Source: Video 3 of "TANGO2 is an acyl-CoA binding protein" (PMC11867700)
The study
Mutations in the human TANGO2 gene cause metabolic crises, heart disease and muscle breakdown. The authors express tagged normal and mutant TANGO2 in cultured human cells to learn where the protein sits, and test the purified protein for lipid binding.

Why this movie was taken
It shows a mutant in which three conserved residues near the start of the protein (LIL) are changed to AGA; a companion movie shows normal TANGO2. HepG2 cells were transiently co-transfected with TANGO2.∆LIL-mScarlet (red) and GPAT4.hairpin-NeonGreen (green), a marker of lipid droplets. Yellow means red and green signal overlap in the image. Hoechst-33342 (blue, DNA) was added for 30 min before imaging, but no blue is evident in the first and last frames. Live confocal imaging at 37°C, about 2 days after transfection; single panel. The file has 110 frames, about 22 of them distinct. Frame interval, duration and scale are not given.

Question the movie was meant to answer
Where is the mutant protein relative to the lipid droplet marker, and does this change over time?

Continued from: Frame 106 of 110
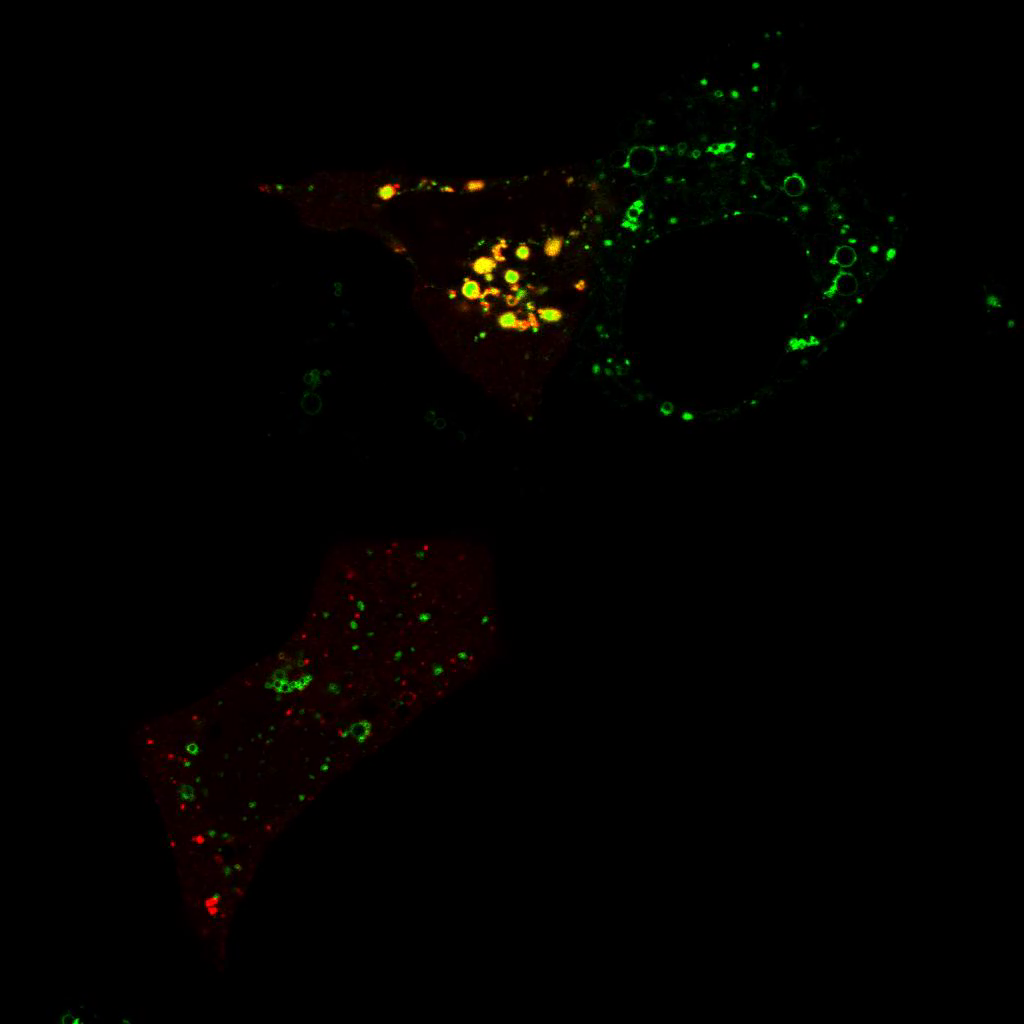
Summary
HepG2 cells store neutral lipid in droplets, whose surface the GPAT4 hairpin marks as rings on larger ones. Two cells express both proteins and keep different arrangements from frame 1 to frame 106; the frame interval is not given, so real times are unknown. In one cell, the mutant and GPAT4 share large, filled bodies, several with a mutant-rich rim, which hold their positions without visible fusion or separation. In the other, about 85% of the mutant signal is diffuse and the rest lies in small puncta, mostly apart from droplets. Droplets and puncta there jostle and pass through focus. Mutant deposits near the narrow tip gather: two puncta touch by frame 11 and stay clustered, and the brightest pair closes its gap between about frames 26 and 46. The cluster's neighbouring droplet moves away between frames 96 and 106, while the brightest pair keeps its own. At the largest ringed droplet, one mutant punctum fades after frame 76 and another touches the opposite side from about frame 91. Deposits therefore move, meet and part locally, without the mutant changing its overall distribution.

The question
The movie answers partly. In one cell, most mutant puncta stay off GPAT4-marked droplets: about 12-19% of the punctate signal overlaps the marker throughout, more than the roughly 4% expected from random placement, so a minority does sit at droplets. In the other, about 94% of the concentrated mutant overlaps the marker, in filled bodies that may not be ordinary droplets. Neither pattern changes overall from frame 1 to 106, although individual contacts loosen or persist (frames 61, 76, 91 and 106). Neither cell shows the long mutant threads that normal TANGO2 forms in the companion movie, where other work places it on mitochondria (PMC10042531). Normal TANGO2 there overlaps the marker no more than expected by chance, running alongside droplets instead. The clearest difference is thus loss of the thread pattern, not loss of droplet overlap. Two cells cannot show which pattern is typical, overlap does not prove binding, and the unknown interval leaves slower change open. LIL's role in droplet contact needs counts over many expression-matched cells with a mitochondrial marker.

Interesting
1. The shared bodies are filled with GPAT4 instead of hollow, several with a mutant rim. They could be aggregates, degradative compartments or abnormal droplets. A cell without visible TANGO2 in the companion movie also has filled GPAT4 bodies, so filling does not need the mutant and may reflect high marker levels or saturation; the mutant joining them is the unusual part. A neutral-lipid dye, LAMP1 labelling, photobleaching recovery and expression-matched cells would help separate these.

2. Two small structures in the dispersed-mutant cell carry both signals from frame 1 to frame 106: a faint ring beside the main droplet cluster and a droplet near the narrow tip. Some mutant may still coat rare droplets, perhaps through regions outside LIL. Their persistence is clear, but they are near the resolution limit; a neutral-lipid dye with super-resolution z-stacks, including single-label controls, would test it.

3. The largest ringed droplet in the dispersed-mutant cell carries small GPAT4 structures around its rim from frame 1 to frame 106, one of them projecting on a short neck in later frames. They may be docked small droplets or ER contact sites. Their persistence is fairly clear, their identity is a guess; ER and neutral-lipid labels, or correlative electron microscopy, could distinguish them.

